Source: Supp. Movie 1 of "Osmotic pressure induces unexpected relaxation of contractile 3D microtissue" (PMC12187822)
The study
The authors build 3D microtissues of cells in collagen I, held between two flexible T-shaped PDMS cantilevers whose deflection reports tissue force. They add dextran to the medium to apply osmotic pressure and ask how it affects tissue shape and contractility. Large dextran is kept out of the tissue and so loads cells and matrix together; small dextran enters the collagen and loads cells only.

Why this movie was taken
It is the large-dextran case. A microtissue of mouse NIH 3T3 fibroblasts is filmed in brightfield from above, its long axis horizontal, with a cantilever at each end. Dextran of 2 MDa (1 kPa) is added at t = 12 min; the label '+ Big Dextran' marks its presence. Top panel: brightfield alone. Bottom panel: the same images with arrows from particle image velocimetry, giving displacement relative to the image at t = 0, coloured from 0 (blue) to 6 µm (dark red). The clock reads hours:minutes, 00:00 to 00:58, one frame every 2 min. Scale bar 50 µm.

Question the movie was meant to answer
Does the microtissue change shape after osmotic pressure is applied to the whole tissue, and if so where, in which direction and when?

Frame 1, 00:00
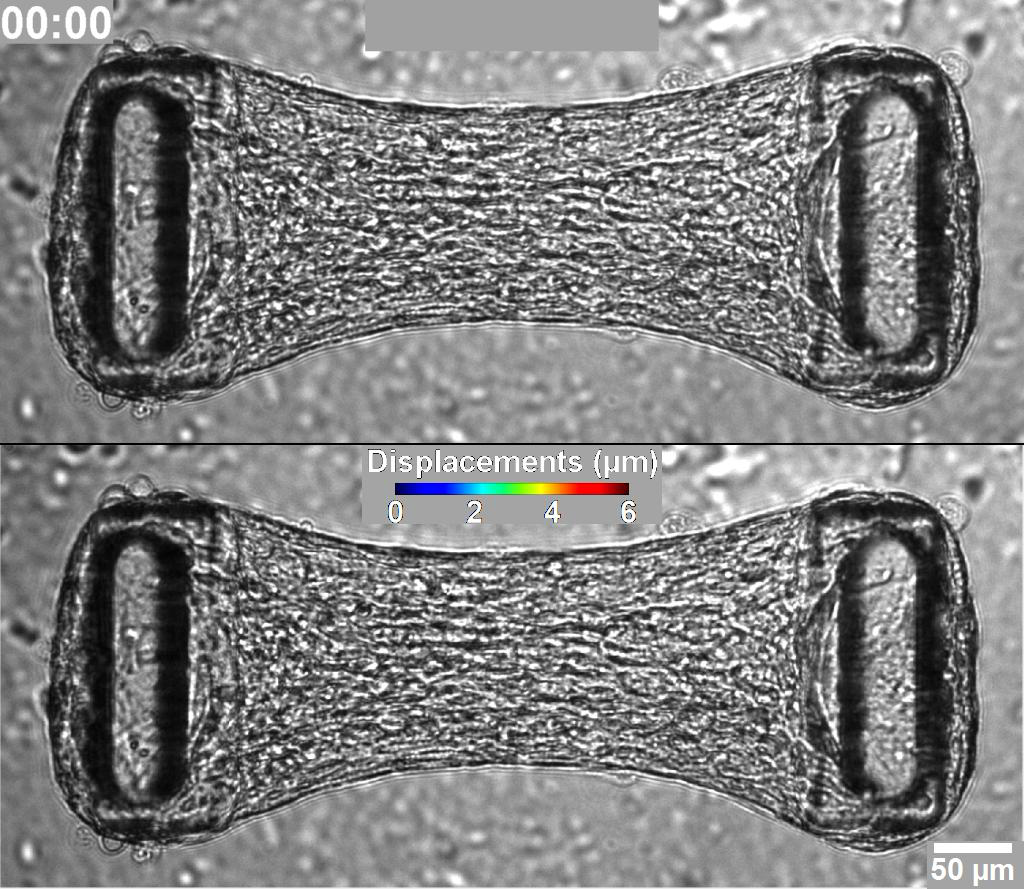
NIH 3T3 fibroblasts have pulled a collagen I gel into a taut band anchored around two flexible PDMS cantilevers. The cells grip collagen fibres, in such tissues mainly through integrin adhesions, and actomyosin tension passes from cell to fibre to cantilever. The cantilevers resist along the long axis, whereas the free sides have nothing to pull against. This explains why the flanks bow inward, to a waist of roughly 140 µm, while the tissue stays wide where it wraps the caps. Elongated, refractile texture runs lengthwise through the middle and along the smooth margins, as expected of cells and fibres aligned with tension; near the caps it is less ordered. Brightfield cannot separate cells from collagen, and a few rounded cells cling to the outside of the caps.

The 2 MDa dextran to come should be too large to enter the collagen mesh, so it should draw water out and compress cells and matrix together. Passive squeezing could narrow the tissue, and any change in myosin contractility should also move the cantilevers.

For now no dextran is present, and the tissue appears intact and already compacted. The absence of arrows simply marks this image as the zero-displacement reference; whether the tissue is at mechanical steady state must be judged from the next 12 minutes.

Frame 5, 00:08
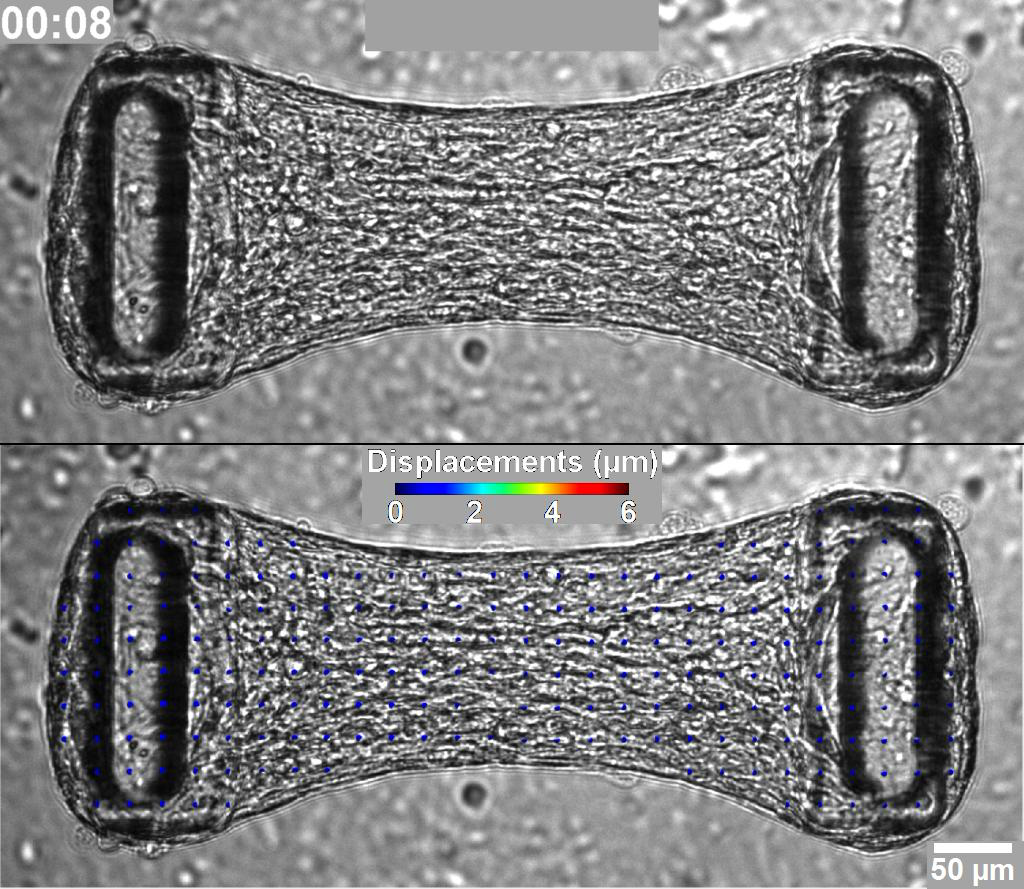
The microtissue is close to mechanical steady state before any dextran arrives. Over these 8 minutes the waist stays at about 140 µm, both cantilevers hold their positions, and the displacement vectors remain little more than dots, well under 1 µm across the tissue. The vectors are marginally larger around one cantilever by now, but this shows no inward pull or narrowing and is too small to call contraction.

Stillness here does not mean the cells are passive. The fibroblasts are probably still cycling myosin and remodelling adhesions, with their summed pull balanced by the bent cantilevers and the stretched collagen. Fine texture between the caps does shift in places while the outline stays fixed, which fits small local cell rearrangements, although a slight focus change could look the same.

This gives a quiet baseline: a coherent displacement of a micrometre or more after 12 min would stand clear of the tissue's own drift.

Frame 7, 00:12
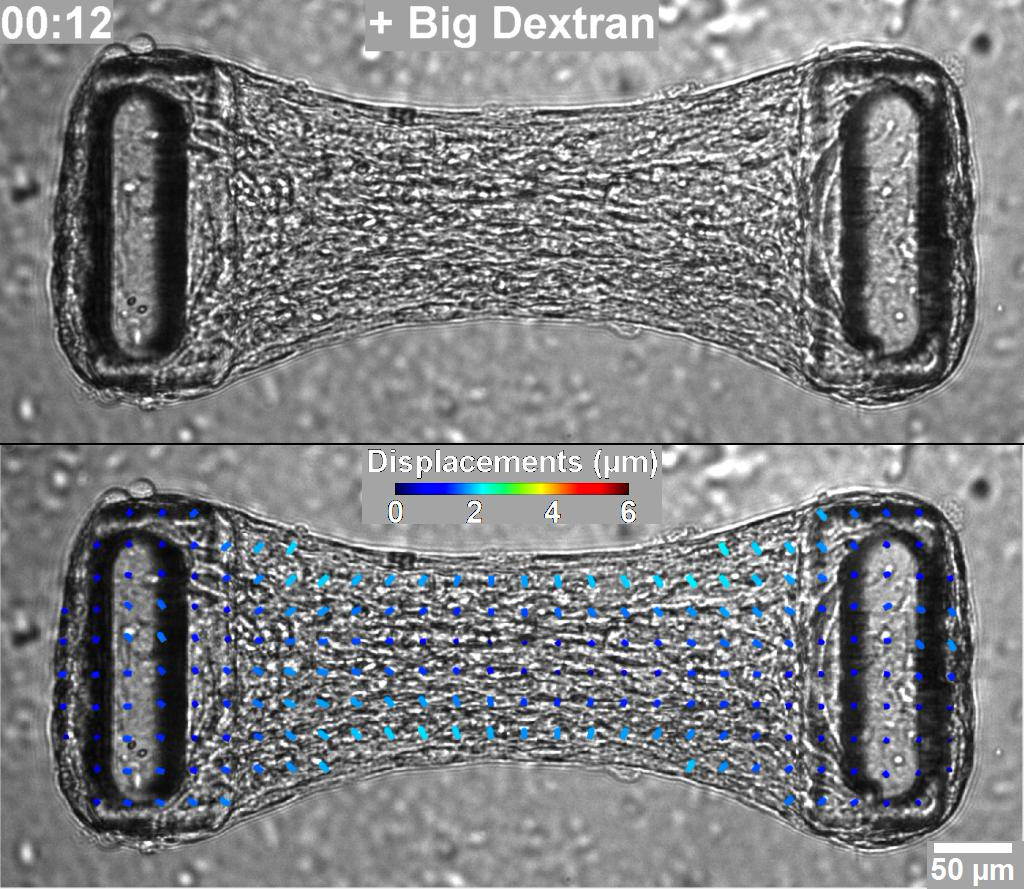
The microtissue has begun to compact from its free sides and, at the same moment, to lengthen slightly, as soon as the dextran is present. It was still quiet at 00:10, yet by 00:12 both flanks have moved inward by about 2 µm while the midline of the waist barely moves. The waist is about 5 µm narrower, and the tissue wrapped behind each cap has drawn in by about 3 µm. Opposite motion on opposite sides rules out stage drift, although adding medium may have altered focus and contrast.

Such a fast onset best fits water leaving the tissue under the osmotic load, with cells and collagen squeezed together. Stronger myosin contraction is not needed to explain the narrowing, because the cantilevers have not been pulled together: both caps have already moved outward by a little under 1 µm. Toward the ends the flank vectors tilt from inward to capward, and tissue there has shifted outward by 1 µm or slightly more. That could reflect lateral squeezing that lengthens the band, or an early drop in tension; 2 minutes cannot separate these.

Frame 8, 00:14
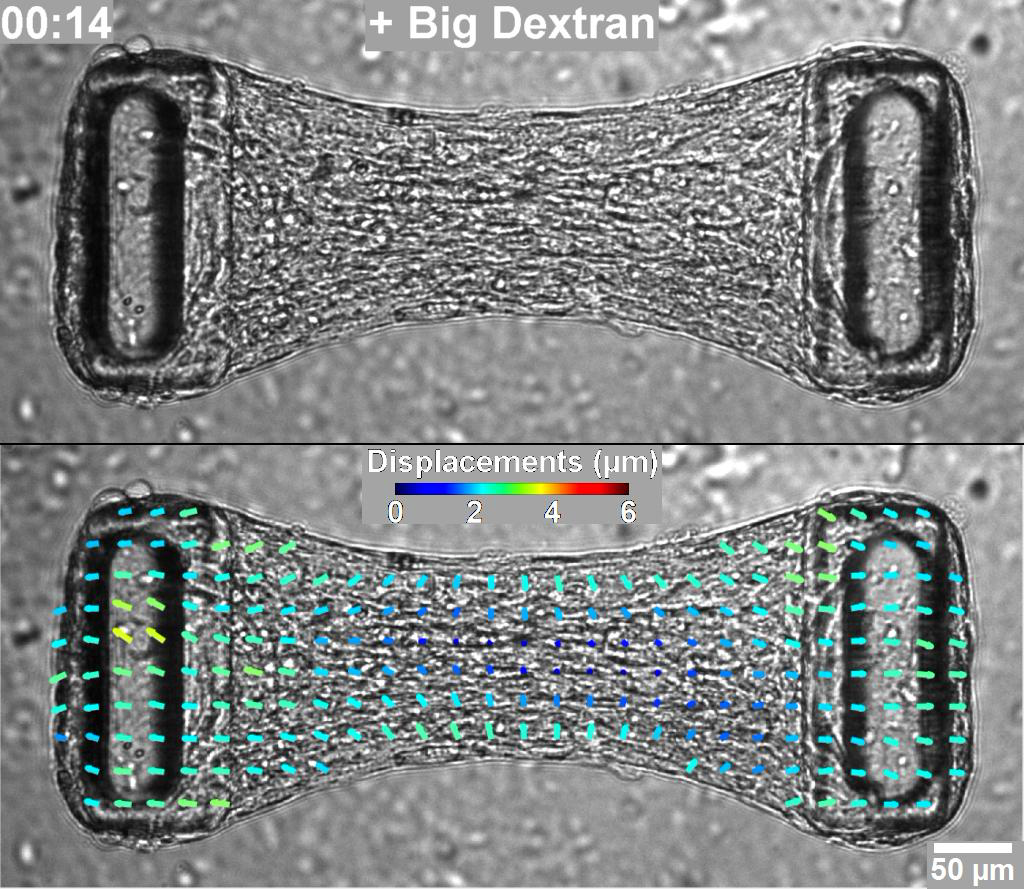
The microtissue keeps lengthening as it narrows further, and its net pull on the cantilevers has fallen. Both caps have sprung outward by about 2.5 µm since the start, roughly two thirds of that in the last two minutes, whereas the waist margins have moved in only a little more, to about 2.5–3.5 µm each, leaving the waist some 7 µm (5%) narrower. The tissue near each cap travels with it, the layer wrapped behind each cap is drawn in by about 4 µm, and the centre barely moves. Inward flanks with outward ends cannot be explained by stage drift or a uniform magnification change.

This supports the earlier hint of motion toward the caps and argues against a contractile boost or simple uniform shrinkage, either of which should draw the cantilevers together. Water loss may compact the band mainly sideways, with its aligned cells and fibres resisting shortening and being squeezed lengthwise. Actomyosin tension may also be dropping. Cantilever recoil reports lower net force but cannot separate these. The largest vectors, within the outline of one cap, probably reflect PDMS or debris texture rather than tissue.

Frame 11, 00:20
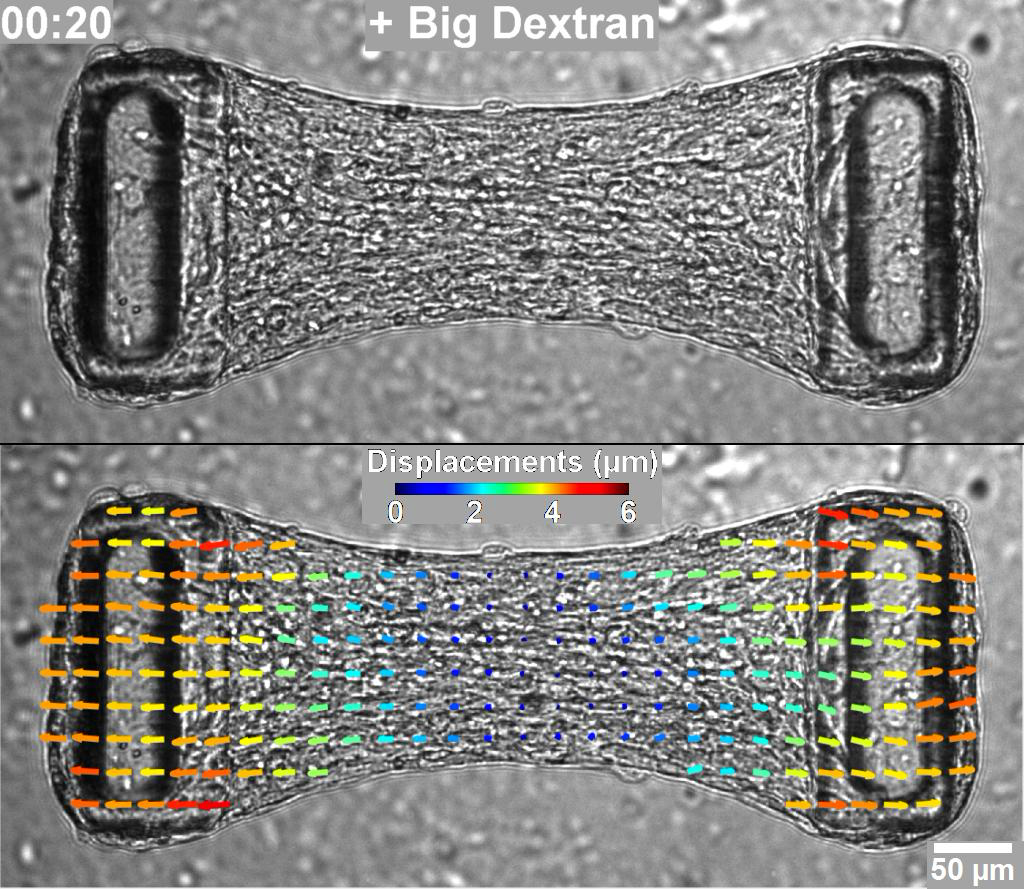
The microtissue keeps lengthening as its pull on the cantilevers falls, but its early narrowing has largely reversed. Both caps move outward from roughly 2.5 µm to 4–4.5 µm, mostly by 00:18 and then more slowly. Displacement rises steadily from a nearly still centre toward both caps, so the whole band is stretching by nearly 2%. Meanwhile the inward motion of the flanks, greatest at 00:14, fades in every image from 00:16, and by 00:20 the waist is within about 2 µm of its starting width. The tissue behind the caps recovers more slowly: its outer margin is only back where it began although the caps have moved out, so this layer is still some 4 µm thinner.

This weakens my earlier idea that sideways squeezing drives the lengthening, since the ends kept moving out while the waist widened. Lower actomyosin tension would explain both, because weaker pull lets the cantilevers recoil and the concave flanks relax outward. Osmotically compressed cells may be generating less force, but passive changes in cell–collagen stress remain possible. Water loss need not have reversed: tissue thickness, which could have shrunk, is invisible from above.

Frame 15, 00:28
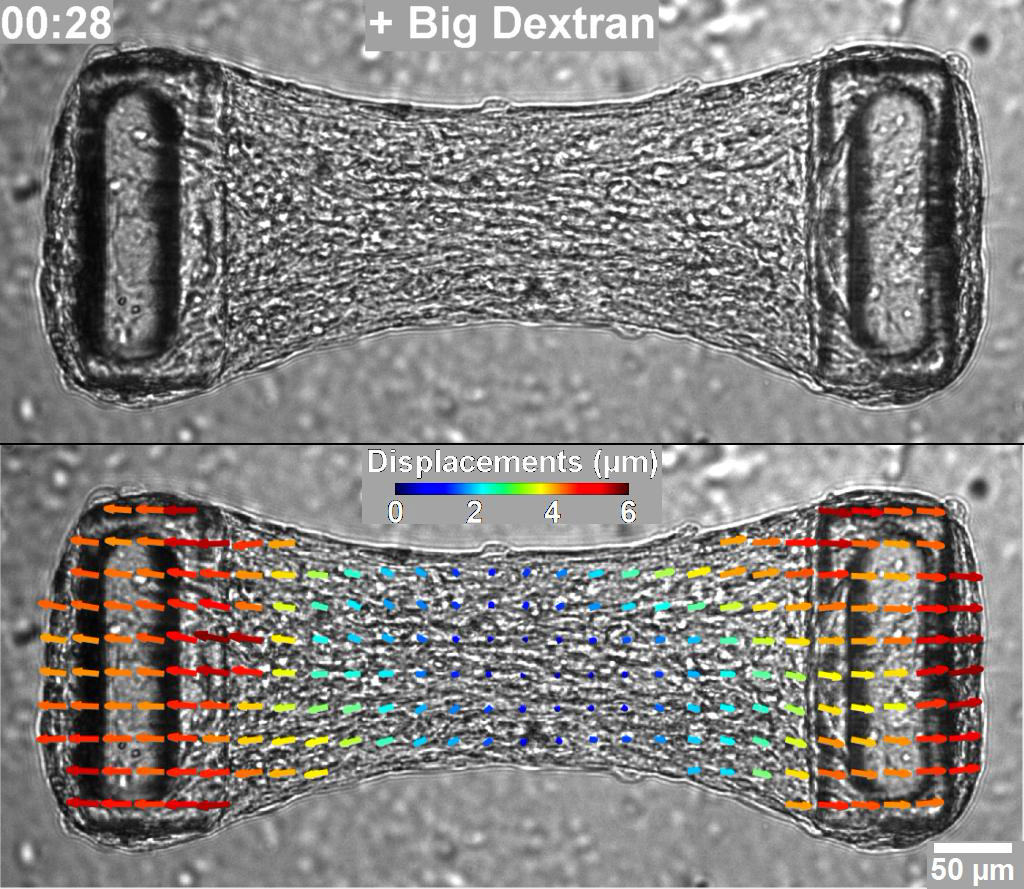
The microtissue is settling toward a new, lower force balance: its pull on the cantilevers keeps falling, but far more slowly. The caps creep outward by only about another 0.5 µm in 8 minutes, to roughly 4.5–5 µm, with no sign of contraction recovering. The waist regains its starting width of about 140 µm and the central tissue hardly moves. Behind the caps the compacted layer has regained part of its thickness, so compaction is fading there too.

The small added stretch lies beside the caps, where cells and fibres were less ordered, while the aligned midsection has almost stopped elongating. Vectors next to one cap jump to 5–6 µm at 00:26, but the tissue texture there creeps without any such jump, so changing contrast at the PDMS edge is the likelier source.

A fast recoil followed by creep fits a drop in actomyosin tension, then slower cytoskeletal and adhesion relaxation, probably. Because 1 kPa equals only about 0.4 mOsm, cells are more likely sensing compression through the dehydrated matrix than shrinking by direct osmosis, as argued for cell aggregates under large dextran (PMC8064752).

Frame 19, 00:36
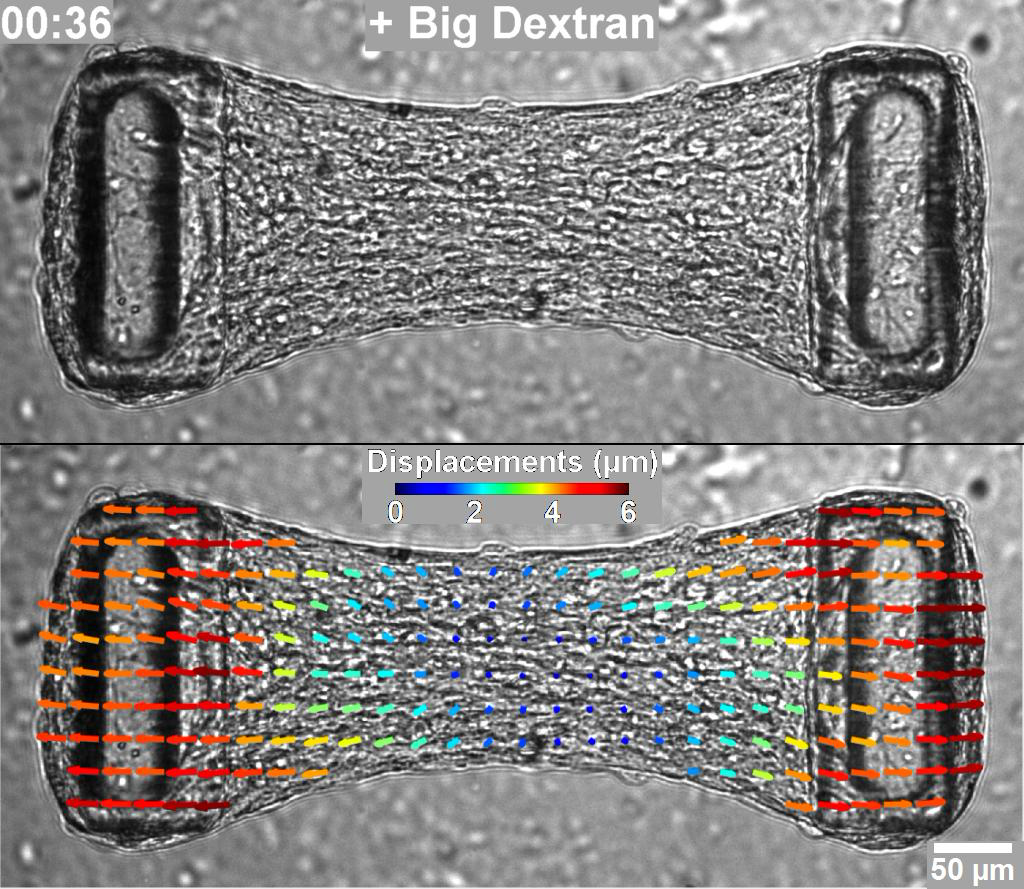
The microtissue has now essentially reached its new, lower force balance. Both caps remain displaced outward by about 4.5–5 µm, and their changes over these 8 minutes are no larger than the rise and fall between neighbouring images. The slow creep seen until 00:28 has therefore largely stopped. The waist stays near 140 µm, and the midsection keeps the same gradient, from a still centre to outward-shifted ends.

Because the cantilevers are elastic, a held position means a steady net pull. The fibroblasts have not restored their original tension about 24 minutes after loading, although dextran is still present. Probably actomyosin has settled at a lower activity, balanced by the compacted collagen, but a passive redistribution of stress would look the same.

Vectors behind one cap rise to nearly 6 µm, but that cap's own outer rim has moved by about 5.5 µm, so the tissue there is being carried with the PDMS rather than sliding past it. Lower values over the cap's bright centre are less reliable, because its texture barely tracks the rim.

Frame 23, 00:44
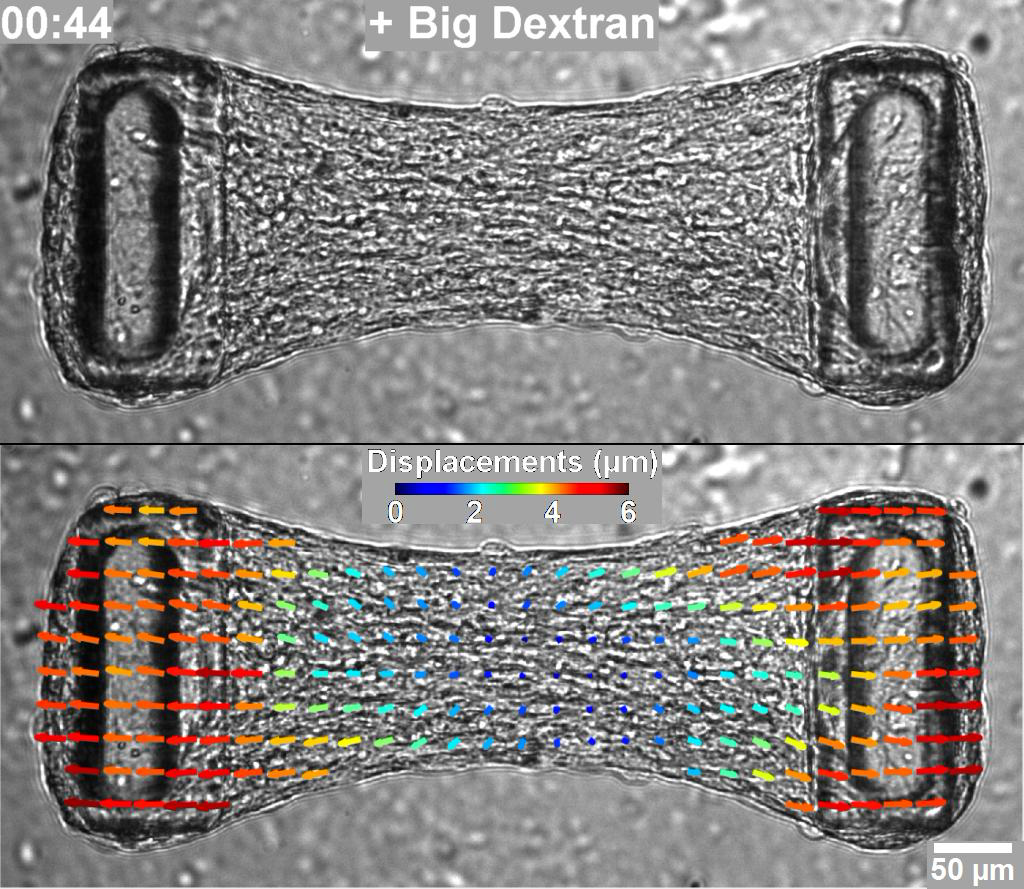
The microtissue is holding its lower force balance, about 32 minutes after loading. Both cantilevers stay about 4.5–5 µm outward of their starting positions, the waist remains near 140 µm, and displacement still rises from an almost still centre toward the ends. The net pull has neither recovered nor dropped further, so the fibroblasts show no sign of restoring their original tension while the dextran is present. Probably a lower actomyosin output is being sustained, though passive stress redistribution in compacted collagen would also hold steady; only washout or a myosin inhibitor could separate these.

Between waist and caps, displacement still fans out along the diverging margins, broadly following the aligned texture. This fits a band whose lengthwise tension has relaxed better than one being squeezed from the sides.

The nearly 6 µm values behind one cap fall, return and partly fall again, so they do not support tissue sliding past the PDMS.

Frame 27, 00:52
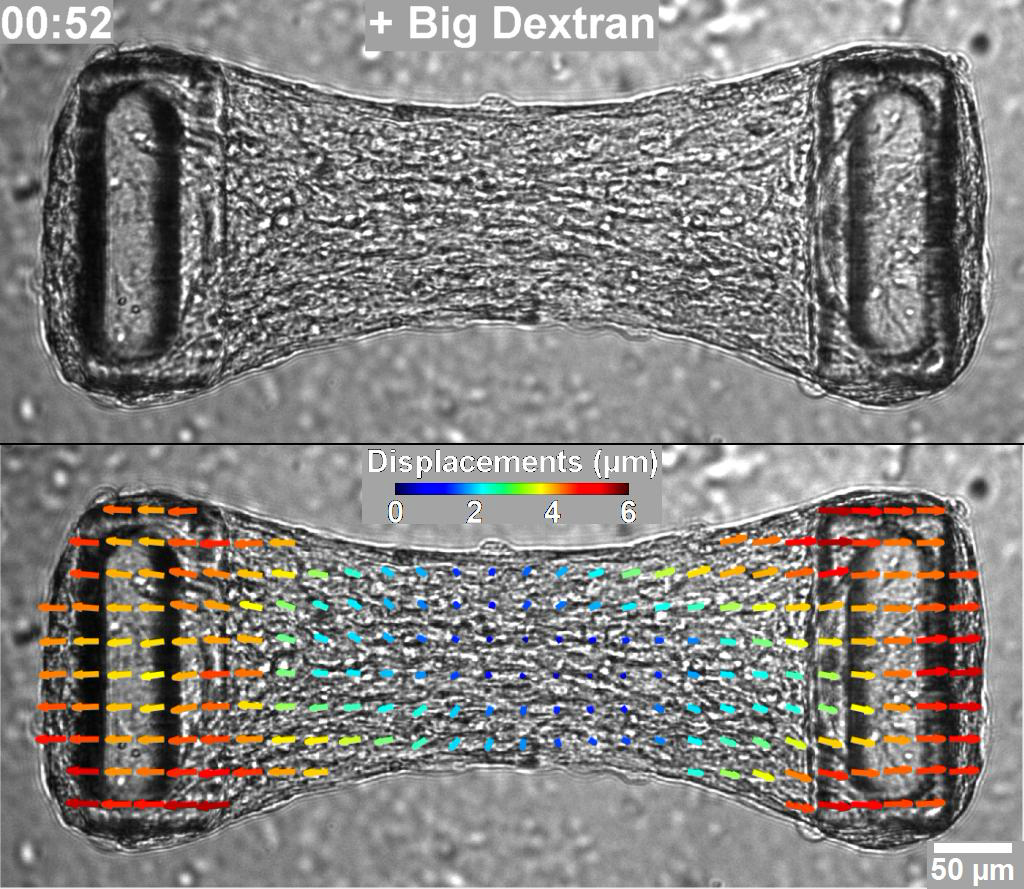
The microtissue still holds its lower force balance, about 40 minutes after loading, with no convincing recovery of tension. The waist stays near 140 µm, and the midsection keeps its still centre and the same rise in displacement toward the ends.

One cap may have eased back inward by about 0.3 µm, but its corners stay put and the opposite cap shows no matching return. The two cantilevers are pulled by the same band, so renewed fibroblast contraction should draw both inward. A one-sided change this small fits a slight drift or tracking error at the PDMS edge better than actomyosin reactivation.

The cells have therefore probably settled into a lower contractile state for as long as the load lasts, although lasting passive compaction of collagen remains possible. Along one waist margin the outline has become scalloped, with a shallow bulge swelling beside an older one. Surface fibroblasts may be protruding or blebbing there, a local change that leaves the tissue's overall pull untouched.

